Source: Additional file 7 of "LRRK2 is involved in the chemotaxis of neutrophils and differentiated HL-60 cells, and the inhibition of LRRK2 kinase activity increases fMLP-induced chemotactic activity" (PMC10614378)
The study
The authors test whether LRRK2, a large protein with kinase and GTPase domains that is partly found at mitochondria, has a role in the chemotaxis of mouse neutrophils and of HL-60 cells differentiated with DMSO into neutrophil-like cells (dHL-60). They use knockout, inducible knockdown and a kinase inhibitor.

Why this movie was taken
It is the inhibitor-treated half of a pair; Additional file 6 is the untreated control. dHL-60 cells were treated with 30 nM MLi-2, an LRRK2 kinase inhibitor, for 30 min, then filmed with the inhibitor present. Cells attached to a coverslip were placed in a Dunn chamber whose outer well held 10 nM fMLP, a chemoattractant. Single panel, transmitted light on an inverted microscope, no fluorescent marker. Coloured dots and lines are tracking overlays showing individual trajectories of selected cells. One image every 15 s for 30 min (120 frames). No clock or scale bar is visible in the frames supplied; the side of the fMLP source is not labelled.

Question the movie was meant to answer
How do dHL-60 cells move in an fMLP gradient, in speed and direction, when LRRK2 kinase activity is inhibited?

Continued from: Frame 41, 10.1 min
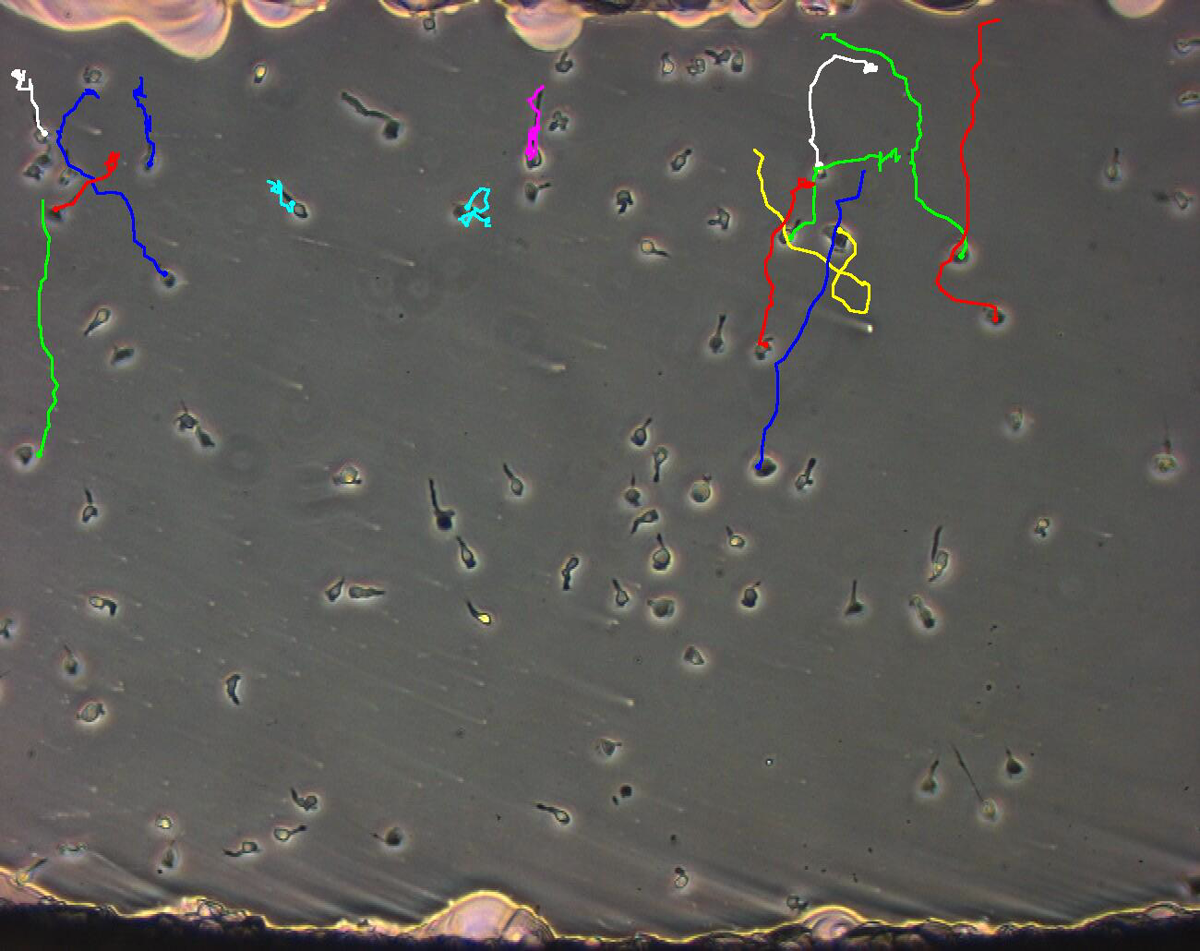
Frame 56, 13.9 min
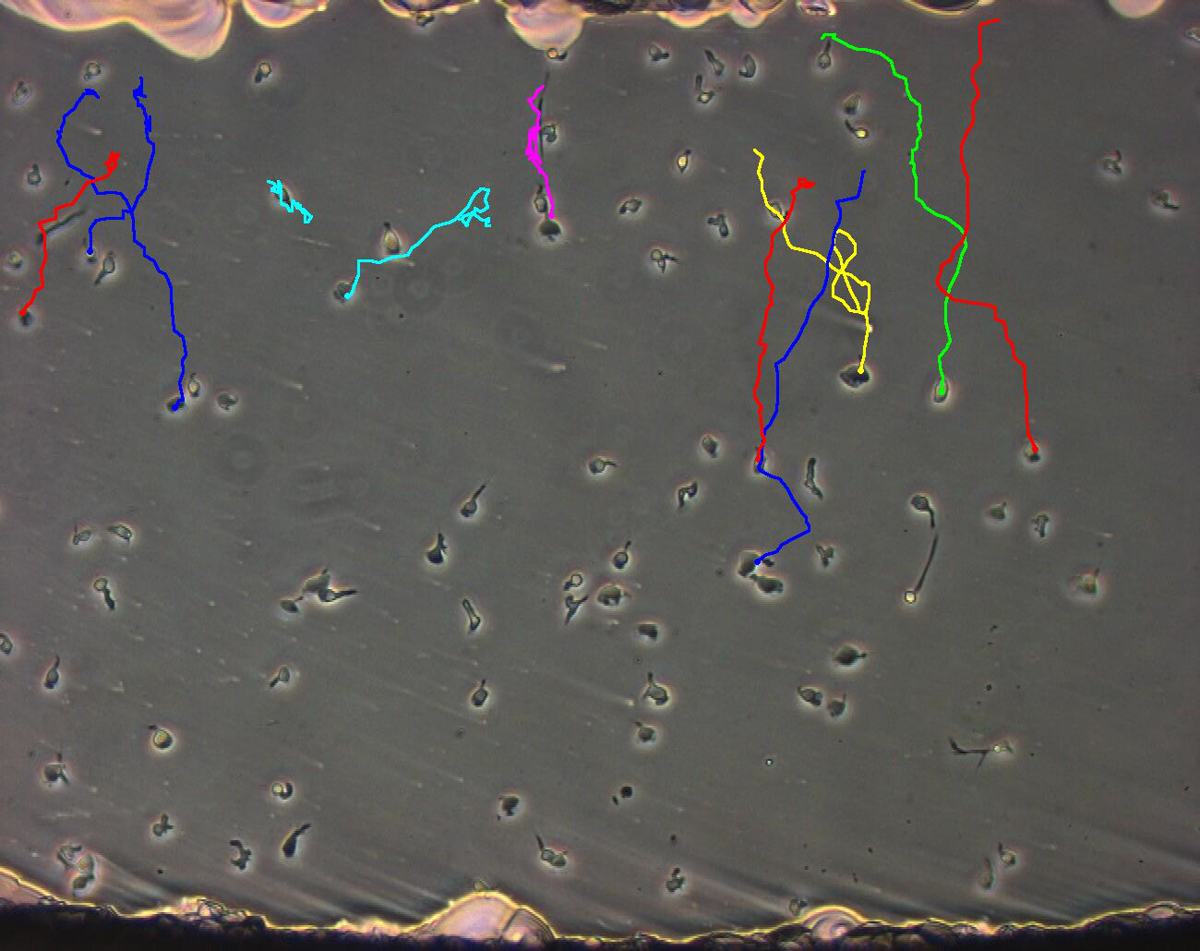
Steering recovers after several errors, so the sideways turns seen earlier were detours and these cells can still reorient with LRRK2 kinase inhibited. The looping broad-fronted cell turns inward from about 11 min and by about 12.5 min passes the point where it had doubled back. The cell that had veered off its straight path also heads inward again. Probably fMLP signalling re-biases their Rac-driven fronts, since both settle on the direction most tracked cells share.

Paused cells start in different ways: one sets off obliquely before turning inward, another moves inward only in the last minute, and a third still barely moves. Four trails also end, only one of them at the side of the field, so those cells' outcomes are unknown. Deeper in the bridge, a tracked cell meets a neighbour, spreads crosswise and changes course, so contact probably adds some of the wandering.

Near the far edge, the long-tailed cell's body appears pulled back toward its anchored tail, probably because its front lost grip while the rear held. In another elongated cell, the two ends pull apart along a thinning neck as bulk collects at the end nearer the starting edge, suggesting competing fronts, or two tethered cells.

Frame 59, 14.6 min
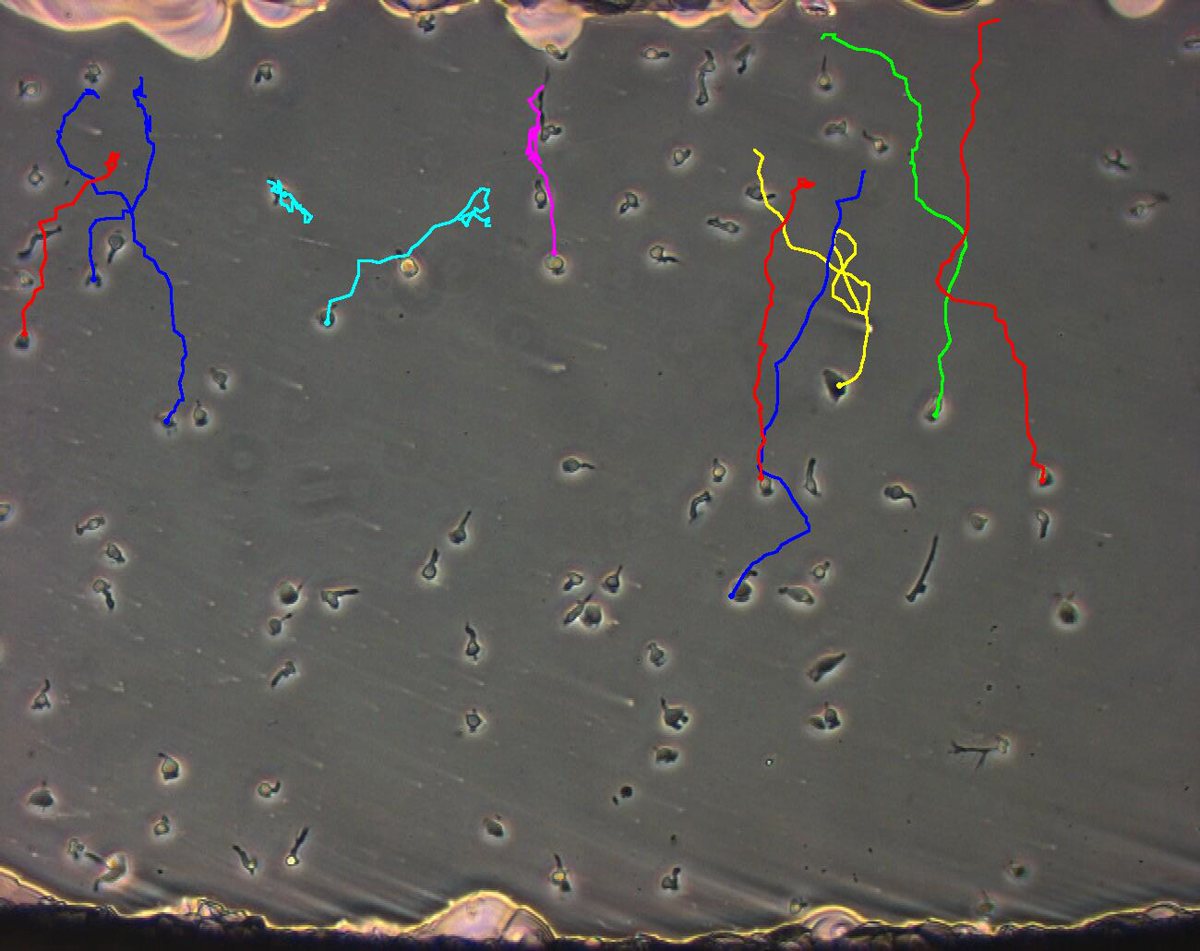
Inward crawling stays brisk with LRRK2 kinase inhibited: within 45 s most tracked cells gain about a body length deeper into the bridge, including the one that had only just set off. That cell advances while spread and dark, then rounds into a bright body in the last 15 s, probably as its front retracts or loosens its grip. The broad-fronted cell that had recovered its course swings sideways again without stopping, so its recovery was only temporary. The longest-paused tracked cell still barely moves.

Cell contacts are breaking without halting migration. The deepest tracked cell leaves its neighbour and resumes inward travel while the neighbour heads sideways. A cluster of overlapping cells also separates.

The elongated cell with a thinning neck now parts in two: its bulky end crawls off sideways, leaving a rod that gathers mass at its opposite end. This favours two tethered cells over competing fronts, though a shed rear fragment remains possible.

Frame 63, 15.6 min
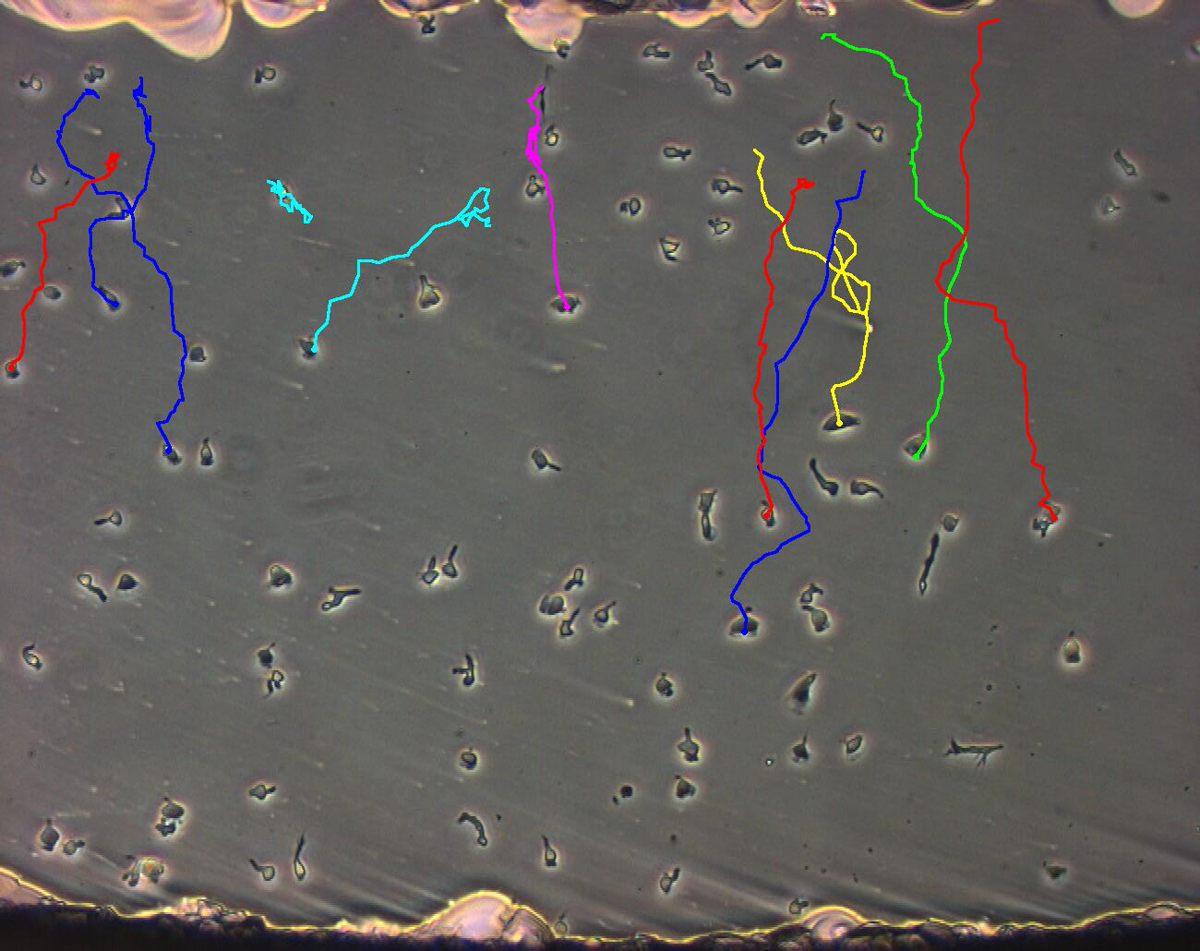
These cells keep their inward bias with LRRK2 kinase inhibited: most tracked cells gain roughly one to two body lengths in a minute. Steering recovers again in the looping broad-fronted cell, which stops going sideways and turns inward over about 30 s, ending as a wide crescent across its direction of travel. Probably Rac- and Arp2/3-driven actin growth has rebuilt its front toward the fMLP. The deepest tracked cell makes a similar turn.

The late starter, which had rounded up, keeps advancing and then flattens into a broad, dark body, so rounding did not stop it. Contacts keep re-forming, as one tracked cell now overlaps an untracked neighbour.

The rod loses the bulk at its far end, so that was not a lasting front. The cell that had crawled off it moves farther away, to a curved neighbour, while a different compact cell approaches the rod's other end.

The longest-paused tracked cell lies compact beneath its own trail, having drawn back to about where it started, so it is still shifting in place rather than migrating.

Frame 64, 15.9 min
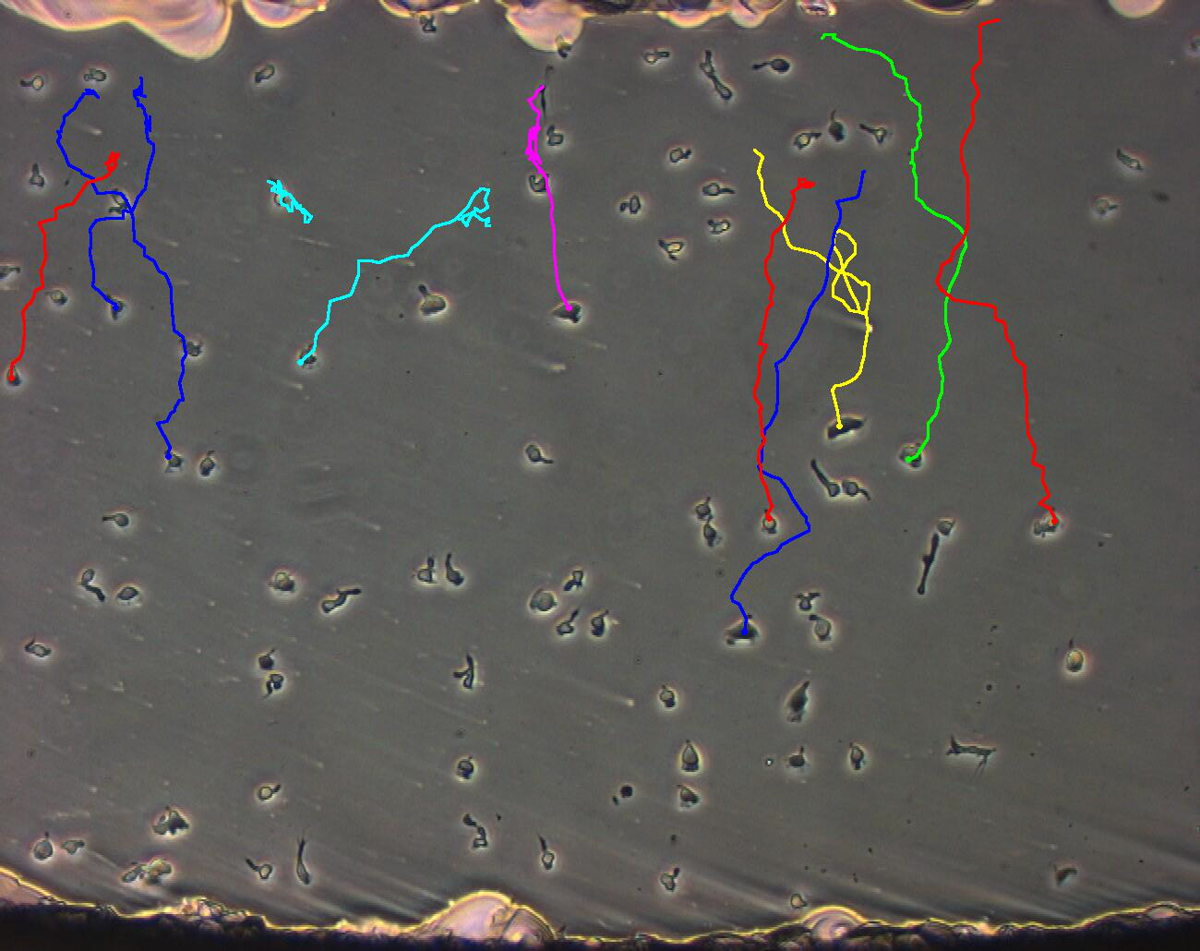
Fronts widen more than cells travel in this single 15 s step, and the inward bias is unchanged with LRRK2 kinase inhibited. Most tracked cells gain well under a body length. The deepest tracked cell flattens from a brighter body into a broad, dark crescent lying across its path. The formerly looping cell keeps its own crescent and edges inward, so its rebuilt front has held for now. Such crescents probably reflect wide Arp2/3-driven lamellipodia, with spreading briefly outpacing advance.

Contacts and shapes remain labile. Mid-bridge, what looked like one elongated body resolves into two compact ones still touching end to end, favouring two cells in tandem. A rod-shaped cell is joined by its neighbour, and near the far edge two overlapping cells draw into one angular, spread mass. Nearby, one dark cell rounds and brightens, probably losing spread area. One step cannot show whether any of these changes lasts.

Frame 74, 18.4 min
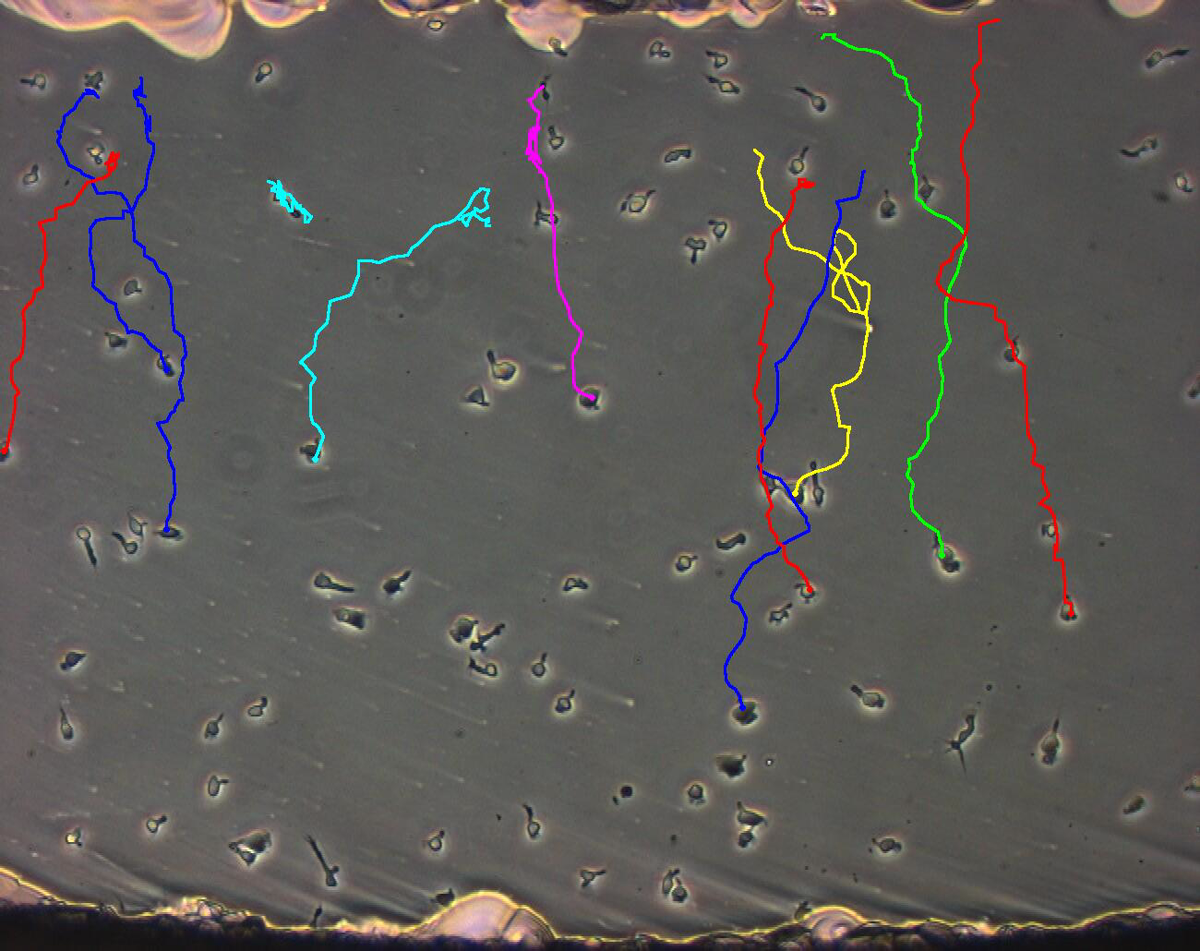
The gradient bias holds with LRRK2 kinase inhibited: over 2.5 min most tracked cells travel roughly three body lengths deeper into the bridge, several at a slant. No tracked cell with a clear body turns back toward the starting edge, so errors in this interval are sideways.

Wide crescents prove to be brief states. Both crescent-shaped cells lose that form within about 30 s. The deepest one trails a long side tail, pulls it in, and still advances inward, so steering does not need a lasting broad front; actin growth probably keeps rebuilding at different points of the leading side.

The formerly looping cell reaches two untracked neighbours by about 17 min, then slides sideways along with them before edging inward. Contact probably diverted it, although another spontaneous turn is possible.

Near the far edge, an elongated cell lying crosswise becomes forked, its bulk shifting toward the starting edge while thin processes stay stretched behind, consistent with competing protrusions or incomplete detachment.

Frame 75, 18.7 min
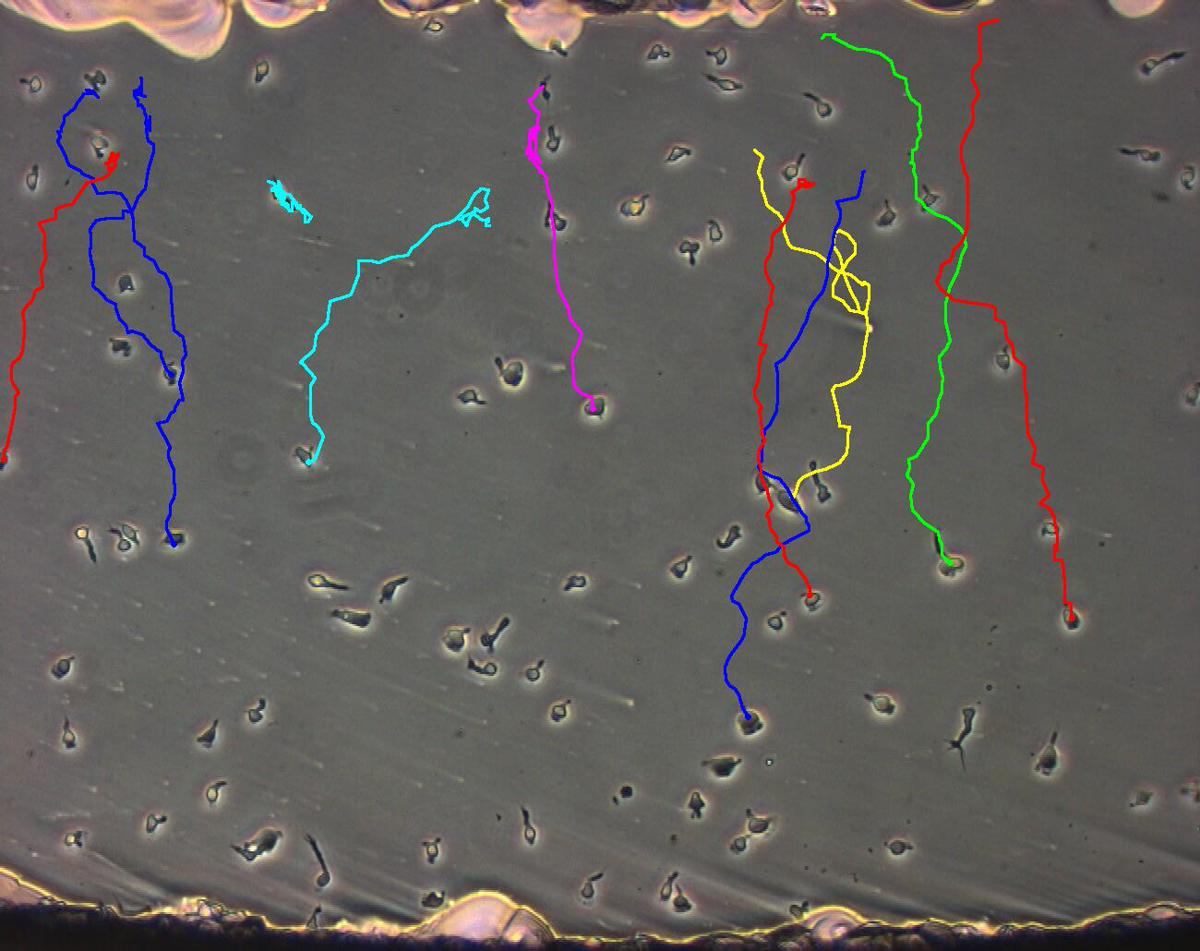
Inward crawling continues with LRRK2 kinase inhibited, in short steps: over 15 s most tracked cells gain about half a body length or less, and none with a clear body turns back. One near the starting half slips slightly sideways. The deepest tracked cell edges inward with a compact body, as expected after it pulled in its side tail.

The formerly looping cell barely advances. It now lies as a slanted oval between its two neighbours, so contact probably still hampers it, although a pause while its front repolarizes would look similar.

Contacts elsewhere loosen quickly. In the central cluster, a broad cell and the branched neighbour it was touching separate, and a pair near the far edge also moves apart, consistent with weak cell–cell adhesion. Beyond the deepest tracked cell, one spread cell widens crosswise while its neighbour lengthens, probably from local shifts between actin protrusion and contraction. The forked cell hardly changes.

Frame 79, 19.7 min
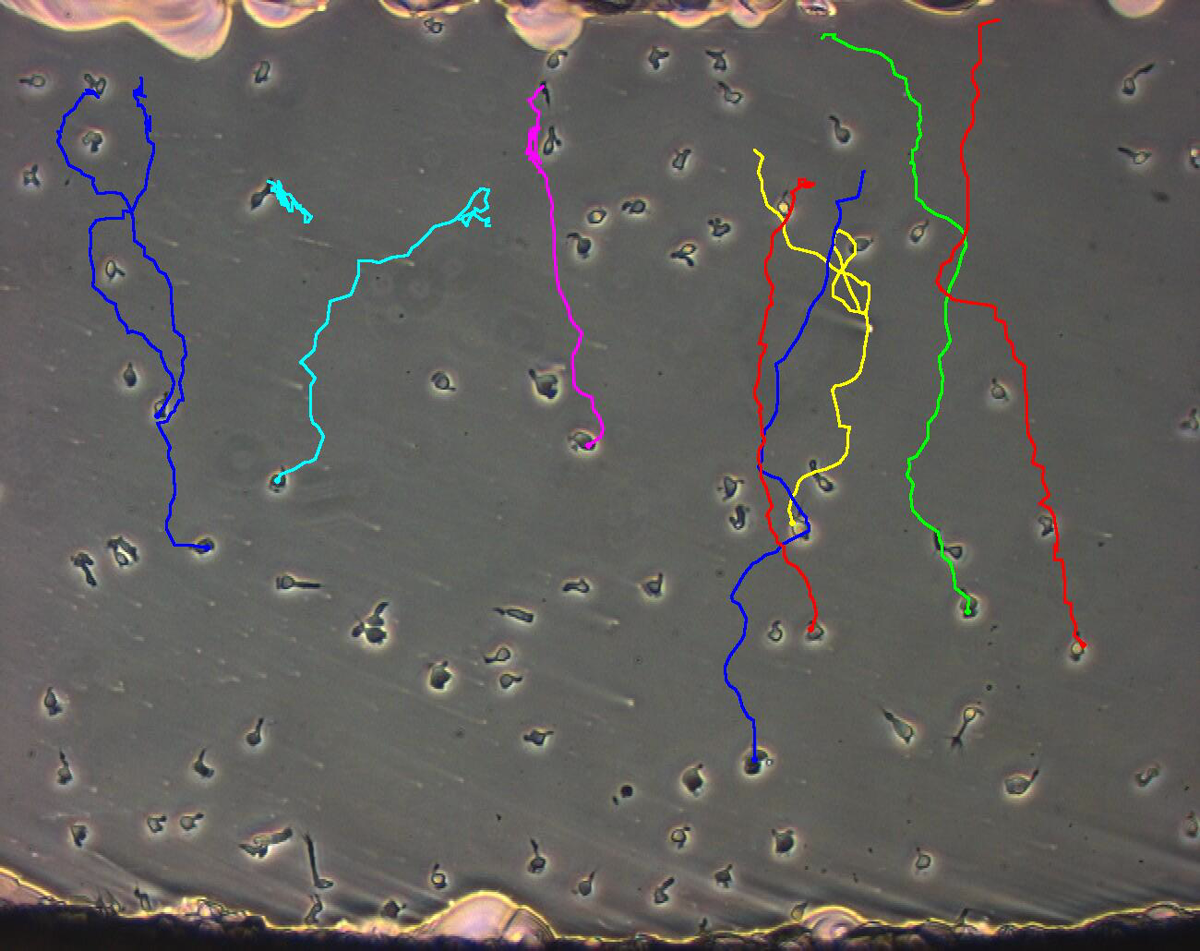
Gradient bias persists with LRRK2 kinase inhibited: over one minute most tracked cells gain roughly one to two body lengths inward. Steering errors are again sideways: one cell in the starting half slides mainly sideways, and another turns almost at a right angle partway through the minute. One tracked cell near the field edge leaves view.

The formerly looping cell escapes its neighbours. It stays wedged beside them, lengthens and then moves inward as they separate from it. This strengthens the idea that contact had hindered it, though repolarization could coincide. The deepest tracked cell spreads into a crescent, becomes lopsided and gathers again while still advancing, as expected if actin growth shifts along its front.

Contacts keep turning over: two central cells touch and part, while others nearby converge into a lobed cluster.

The longest-paused cell polarizes: its dark body stretches out from beneath its trail with a tail behind, so a dominant front is probably forming and its pause may be ending.

